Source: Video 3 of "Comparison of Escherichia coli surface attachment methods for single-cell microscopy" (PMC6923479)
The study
The authors attach E. coli to coverslips with different adhesives (three poly-L-lysine (PLL) protocols, PEI, Cell-Tak, APTES) or hold them under an agarose gel pad, and measure growth rate, cell size, division and internal pH in single cells.

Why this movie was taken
It is the example time lapse for the "PLL rinsed" coating, in which 0.01% PLL sits on the coverslip for 30 min and is washed off with water before the flow chamber is built. The strain is EK03 (MG1655 with sticky flagella and a pHluorin plasmid). Single-panel phase contrast, 100x objective: cells appear dark with a white halo; no fluorescence is shown. Cells were grown at 37 °C, then imaged at 23 °C, apparently in MM9 glucose medium, under continuous flow of fresh medium. One image every 5 min, 12 h in total (145 frames). No scale bar or clock.

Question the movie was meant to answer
How do cells on this coating behave over many hours, in growth, division, shape and attachment to the surface?

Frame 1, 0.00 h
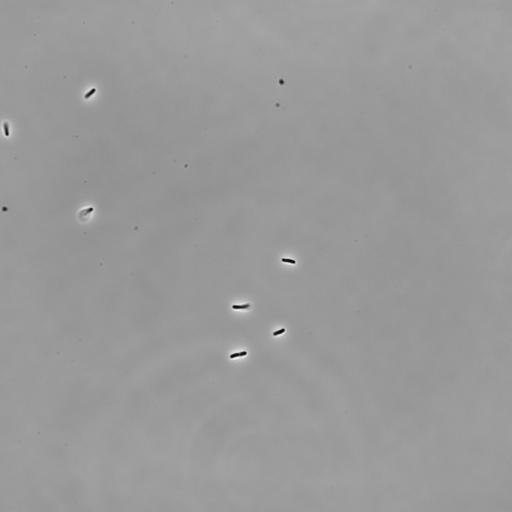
Each E. coli cell here is a rod held to the glass by electrostatics: its envelope, negatively charged mainly through lipopolysaccharide, sticks to the polycation poly-L-lysine, probably helped by the sticky flagella. Normally such a rod lengthens by inserting new peptidoglycan along its side walls, guided by MreB, at near-constant width; FtsZ then assembles at mid-cell and the septum splits it into two. Fresh glucose medium should keep nutrients steady, although at 23 °C growth will be much slower than at 37 °C. The experiment probes whether adhesion leaves this cycle intact, since polylysine can also disturb the outer membrane, and whether daughters, whose new envelope is made after attachment, stay bound.

Seven sparse cells or cell pairs are present, mostly uniformly dark, straight rods with intact outlines, so there is no sign of lysis or gross swelling. They sit at different cell-cycle stages: one in the central group has a clear mid-cell notch, so it is in late septation or just divided, while its neighbour is a short single rod. Attachment also varies. Most lie flat, but one central cell blurs at one end, and an isolated cell has one sharp pole and a smeared body, probably tethered by that pole while the rest tilts or swings in the flow. Growth cannot be judged from one frame.

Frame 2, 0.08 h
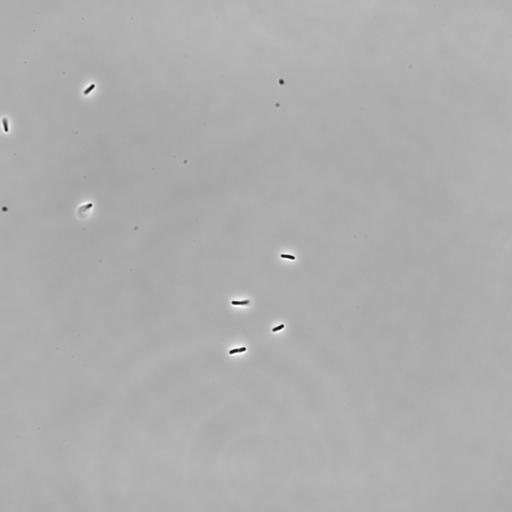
The cells did not visibly change in these five minutes, and all seven cells or pairs are still bound. They shift together by the same small amount, as do specks on the glass, so this is stage drift and no cell has slid or detached. The polylysine contacts therefore hold against the flow so far.

No rod is measurably longer, but that does not mean growth has stopped: if doubling at 23 °C takes a few hours, as is likely, five minutes would add only a few percent to a rod's length. The notched pair stays joined end to end, and the notch looks about the same, so I cannot tell whether its septum is still closing or already complete.

The isolated cell again shows one sharp pole and a blurred body on the same side. That repeat favours a body tilted off the glass, perhaps wobbling in the flow, over free swinging around its tether. The central rod's blurred end also persists, so that pole is probably lifted too.

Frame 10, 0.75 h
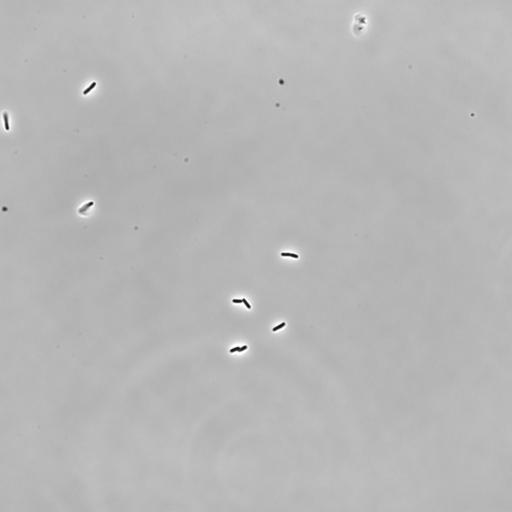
The cells are growing and dividing while stuck to the polylysine. The flat-lying rods have lengthened by roughly 10 to 27% in 40 minutes at unchanged width, as expected from side-wall peptidoglycan insertion, which implies a doubling time of about two to three hours, with the shortest rod the slowest.

The central cell with the blurred end kinks sharply at its middle by 0.33 h, and the angle then deepens slowly. Its septum has probably finished, leaving two daughters hinged at their new poles. The outer daughter is now sharp along its length, so it has come down flat on the glass. My earlier "lifted pole" was therefore really a lifted daughter half. Flow or the push of growth against fixed contacts could drive the pivot.

The notched pair's inner poles now slip past each other, so that division is complete too. The isolated cell's smeared body narrows toward a rod, suggesting less wobble. An irregular refractile body attached by 0.33 h; it could be debris or a loosely held cell.

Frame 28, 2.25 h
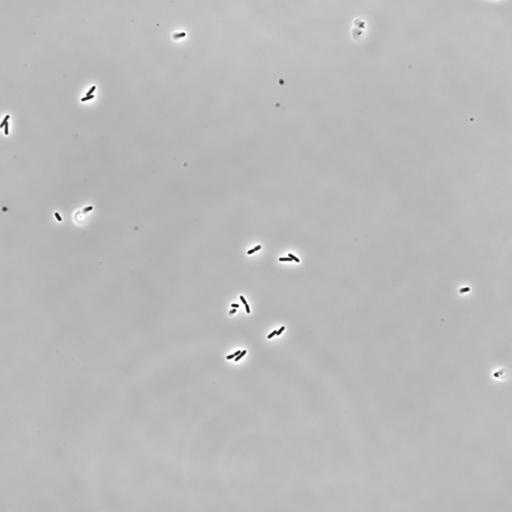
The cells have gone through a full round of division while attached, with a cycle of roughly two to three hours. The four undivided rods notch or kink at mid-length between about 1.0 and 1.75 h, and their halves then pivot or slip past each other. The hinged pair, probably separated by 0.33 h, is already dividing again: by 2.25 h the inner daughter is two separate short cells and the outer one is notched. Growth and septation therefore continue on polylysine.

The slipping probably comes from elongation: anchored daughters push their new poles together, which buckle sideways. On other surfaces E. coli grips most strongly at its old pole, so sisters elongate toward each other and buckle in this way (PMC5856753). The daughters stay bound, at least so far.

Additional cells appear abruptly away from any parent, at about 1.08 h, 1.83 h, 2.08 h and 2.25 h, so they probably settled from the flow. The coating remains sticky, and cell counts alone would overstate growth.

I earlier read the isolated cell as wobbling less; instead its free end becomes a widening bright ring, suggesting it grows up out of focus from its bound pole.

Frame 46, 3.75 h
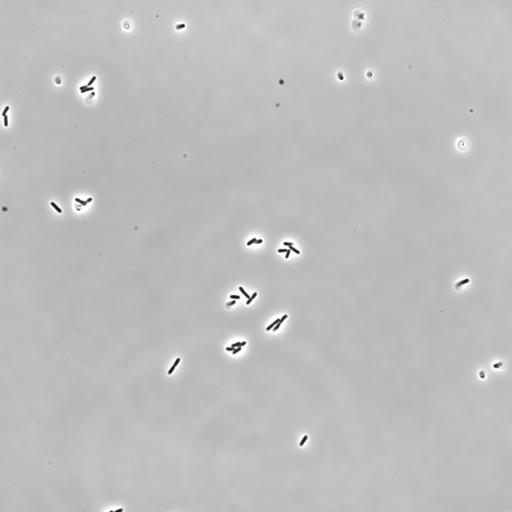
The attached population is well into its next round of division, and what now separates the lineages is how firmly each daughter is held. By 3.75 h one central pair has become four cells, its two members dividing at different times, so sisters are not synchronous. The lower central cluster also has four cells. Rods that landed recently grow too: one that appeared by 2.50 h is roughly 1.5 times longer at unchanged width, consistent with a doubling time near two hours.

The isolated lineage supports out-of-plane growth: between 3.25 and 3.50 h much of its bright ring is replaced by a sharp second rod, so a raised daughter probably tipped down and stuck.

Binding is not universal, which qualifies my earlier remark. A cell near the upper edge abruptly shortens between 2.75 and 3.00 h, losing its blurred end, probably a daughter shed into the flow, though tilting could mimic this. Small cells and defocused rings keep appearing, some perhaps shed daughters landing elsewhere.

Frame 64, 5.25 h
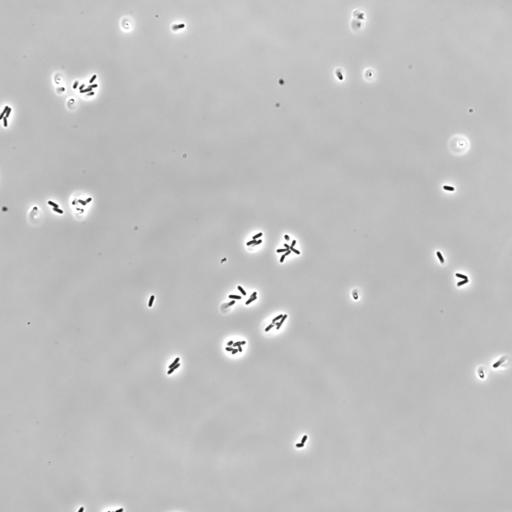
The population keeps growing and dividing at about the same pace, so about five hours on polylysine has not visibly stalled the cycle. The central four-cell cluster and the one below it each reach about seven cells, with sisters still dividing out of step. Earlier landers now divide too: two single rods kink and their halves slip past each other, one by 4.00 h and one by 4.75 h, while a third bends into an angled pair by 4.75 h.

Attachment is being remade at each division. A rod with a blurred end becomes two sharp, hinged rods between 4.25 and 4.50 h, probably as a raised daughter tips down. In the upper-left group, a defocused cell fades between 4.50 and 4.75 h as a new tilted one appears a few cell lengths away, perhaps a shed daughter re-sticking, though a chance landing is possible. The cell near the upper edge has lengthened again with a blurred end, fitting a stub regrowing after shedding. Isolated new arrivals still settle from the flow.

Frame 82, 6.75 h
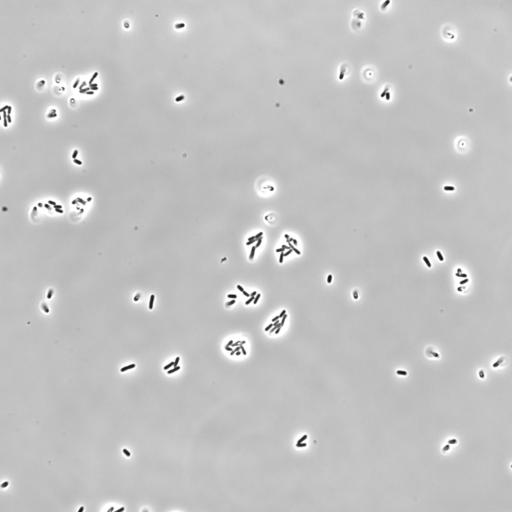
The cells still grow and divide, but shedding a daughter is now a recurrent outcome. The stub near the upper edge, regrown with a blurred end, abruptly shortens again by 5.58 h, about 2.7 h after its first loss, so it has probably shed a second daughter. An end-on cell at right likewise collapses from a wide ring to a compact one by 5.33 h. In both, the bound pole stays and the raised part goes.

A rod that lay flat at right shows the steps. One half pales and blurs from about 6.3 h while the other stays sharp, a septal notch appears between them, and the pale half is gone by 6.75 h with no sister beside the rest. That daughter probably lifted first and was freed when the septum closed. Just below it, another rod likewise blurs at one end and notches, then is replaced by two short parallel rods by 6.42 h, probably a daughter freed and recaptured nearby. Probably the older wall stays anchored while newer envelope has fewer polylysine contacts.

Elsewhere daughters hold: the central clusters grow denser, and a recent arrival with a blurred end becomes two sharp, angled rods by 6.75 h. More than ten new cells appear at isolated sites, so shed daughters from upstream may be feeding colonization.

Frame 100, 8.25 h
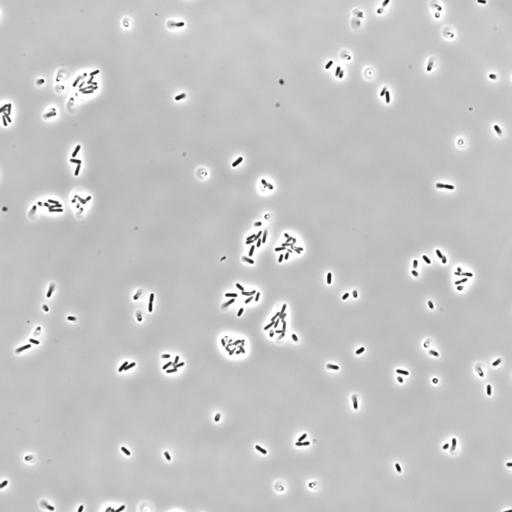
At eight hours the cells are still growing and dividing, but surface cover now rises as much by capture as by growth on the spot. Rods double at about the earlier pace: a lone flat rod at right lengthens by more than half at unchanged width and is notched by 8.25 h. Another kinks by 7.25 h and its halves slide alongside each other. The angled pair at left gains a third cell by about 8.1 h.

Two cells standing end-on as wide bright rings shrink to compact spots between 7.25 and 7.50 h. Each has probably lost its outer daughter and kept a pole-bound stub. For the one at right this is the second such collapse, about 2.1 h after the first, with the ring rewidening in between. That spacing is close to one division cycle, so repeated shedding explains it better than tilting or refocusing. One raised cell near the central clusters instead comes down, giving about three sharp cells by 8.25 h.

Settling comes in bursts, with at least half a dozen isolated cells landing by 7.50 h and more by 8.00 h. Some land beside dense clusters, so they may be locally shed daughters. No lysis or filamentation is evident.

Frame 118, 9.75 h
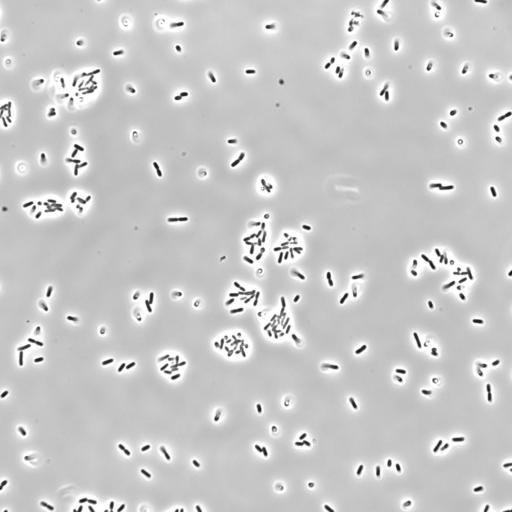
The E. coli are still doubling on the polylysine without general slowing, though not uniformly: a rod that landed by 4.2 h was notched only at 8.25 h and kinks apart by 8.75 h, about twice the usual cycle. Free cells pass overhead more often. Faint streaks, each in a single frame, recur from 8.50 h onward; a few were already present as early as 2.3 h. They are probably rods drifting above the focal plane. One new arrival at 9.75 h is long and already notched, so the drifting supply includes cycling cells, probably shed upstream, though this cannot show where they came from.

Attached cells keep pace: the lower-left cluster grows from about six cells to about eleven, the angled trio becomes five, and a lone central rod lengthens by roughly half, then kinks.

Raised daughters still meet both fates. The upper-edge stub loses its blurred half for the third time by 8.33 h, and the end-on cell at right collapses for the third time by 9.58 h, so a stub can release a daughter about once per cycle. In the upper-right group a raised daughter instead comes down as a sharp rod by 9.42 h, another rod probably lands by 9.58 h, and flat rods divide by 9.75 h. New isolated landings are numerous, so bare coating still captures cells.

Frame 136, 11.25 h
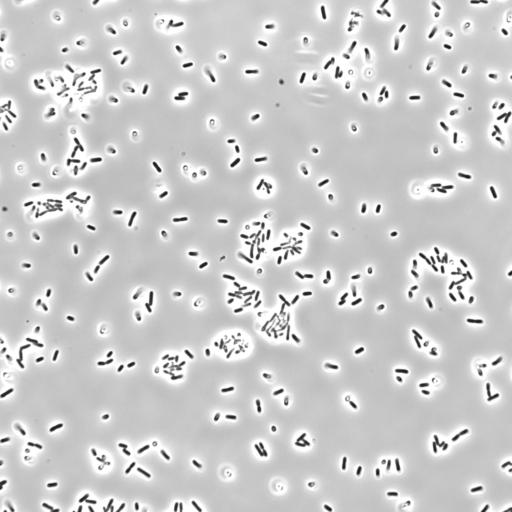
Capture now outpaces growth in open areas. The bare zone between the central clusters and the right-hand cluster stays empty until 10.25 h, gains one cell by 10.50 h and holds nearly ten by 11.25 h. The glass there evidently still binds, so supply of drifting cells, probably multiplying and shed upstream, limits landing. Two short parallel rods there are not sisters: one lands by 10.75 h, the other beside it by 11.00 h without the first being halved.

Bound cells keep cycling: the sliding pair at right becomes about four cells, and the right-hand cluster fills in. A compact ring that lands beside that pair by 10.00 h widens steadily, consistent with a pole-bound cell growing out of focus. The stub near the upper edge, which had lost three daughters, keeps one this time: by 10.17 h its blurred end has become a short, sharp rod hinged to it.

Shedding can also take a flat daughter. Between 9.75 and 9.83 h two notched rods each lose one half: one had lain flat with both halves equally sharp, the other is the long rod that had only just landed. A single short rod appears a few cell lengths away, perhaps one of these daughters recaptured. Central clusters look crowded, so growth may be pushing some cells off the glass.

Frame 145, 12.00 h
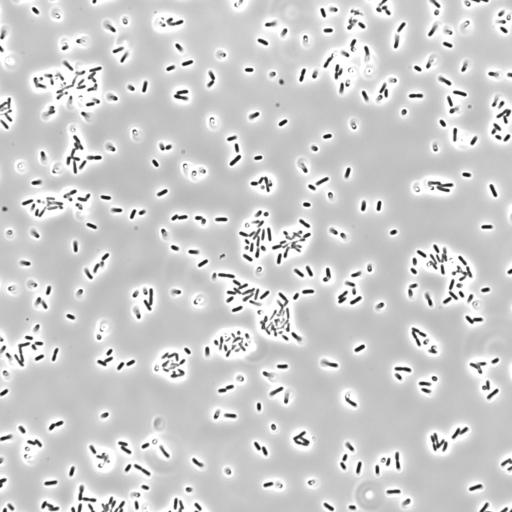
After 12 h on polylysine the E. coli are still completing divisions, so this coating supports growth better than it retains daughters. A notched rod right of centre becomes a kinked pair by 12.00 h, and at left a nearly straight chain breaks into offset cells between 11.83 and 12.00 h.

Other daughters leave. Between 11.58 and 11.67 h three separate rods lose a half together: a flat rod left of centre, a flat notched rod in the upper field, and a nearby rod whose outer half was raised. The shared moment suggests that something common, perhaps a surge in flow, pulled off daughters whose septa were ready. The cell beside the first is not its lost daughter, because it landed before the halving. In the upper field a second rod then appears at the opposite, bound pole of the rod that lost its raised half, so it is a landing or a recapture. Another flat rod left of centre halves by 11.92 h, about 2.1 h after its previous loss. Two raised cells also shrink to compact spots, probably losing outer daughters.

Landing continues beside attached rods and on open glass, while transient streaks suggest cells drifting overhead. The several hundred cells therefore reflect division, loss and capture together. The lower central cluster shows only about 20 in-focus cells, hardly more than at 9.75 h. I see no obvious filamentation or lysis, though crowded clusters could hide either.

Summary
The E. coli on this coating form a growing, dividing population that is only partly held down. Polylysine binds the negatively charged envelope, perhaps helped by the sticky flagella. Flat-lying rods elongate at unchanged width and divide, and sister cells kink and slide past each other. The seven cells or pairs at 0 h had visibly lengthened by 0.75 h, and all the flat rods had divided or were dividing by 2.25 h. Single rods followed through the movie mostly double in 1.7 to 3.0 h, about 2.2 h on average, with one slow rod taking over 4 h. Rods after 9.8 h grow as fast as the founders.

Attachment is renegotiated at each division. Some raised daughters tip down and stick (3.25–3.42 h, 4.25–4.50 h); others are probably shed, leaving a suddenly shortened mother (2.92 h, 5.58 h, 9.83 h, 11.67 h). Isolated cells landed from about 1.1 h, and after about 8 h capture rivalled or outpaced growth in open areas. By 12 h several hundred cells mix old lineages with settlers, probably including shed daughters. The in-focus cell area doubles about every 2.3 h overall, close to the single-rod rate, so landings roughly balance losses.

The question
The movie answers it partly. Growth and division clearly persist for 12 h (0–2.25 h for the founders, 5.25 and 9.75 h for later generations, 12.00 h for notched and kinked rods). Shape is also fairly clear: cells stay straight rods, with no obvious filamentation or lysis, though tilted cells and dense clusters could hide exceptions. Attachment is mixed: founders and many daughters stay, but others are lifted or lost, and newcomers still stick late.

Individual fates are often ambiguous, because losses and landings happen between frames. One field cannot rank this coating against others, although in the paper's APTES movie the number of in-focus cells hardly rises over 10 h, and under the gel pad daughters stay packed together. The coating is polylysine but probably not the rinsed version: the first supplementary movie lasts 10 h as captioned for APTES and the seventh looks like the gel pad, so the fourth should be PLL air-dried. No label in the frames confirms this.

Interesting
1. Clusters grow less than their division rate predicts. The lower central pair would reach roughly 90 cells by 12 h at a 2.2-hour doubling, yet I see only about 20 in focus, hardly more than at 9.75 h. Shedding probably explains much of this, but raised cells are missed and crowded cells may also slow. Confidence: high for the shortfall, moderate for the cause. Test: track lineages with a constitutive fluorescent label and count cells in the outflow.

2. Many cells are bound by one sharp pole with the other end raised, and some shed a daughter about once per cycle from a retained stub: one end-on cell collapses at 5.33, 7.42 and 9.58 h, and the upper-edge stub shortens at 2.92, 5.58 and 8.33 h before keeping a daughter by 10.17 h. E. coli is known to adhere most strongly at its old pole on other surfaces (PMC5856753), which would anchor the stub and free the younger end. Confidence: high for repeated shedding, moderate for mechanism. Test: pulse-label the old envelope with a fluorescent dye, image in three dimensions, and compare a strain lacking flagella.

3. Landings accelerate while bare glass keeps binding, suggesting self-seeding by shed daughters. Upstream growth or contaminated tubing could also supply cells. Several rods lose halves in the same five minutes (11.67 h), hinting that flow surges help release them. Confidence: low to moderate. Test: mix two fluorescent strains in separate upstream and downstream patches, and vary flow rate.

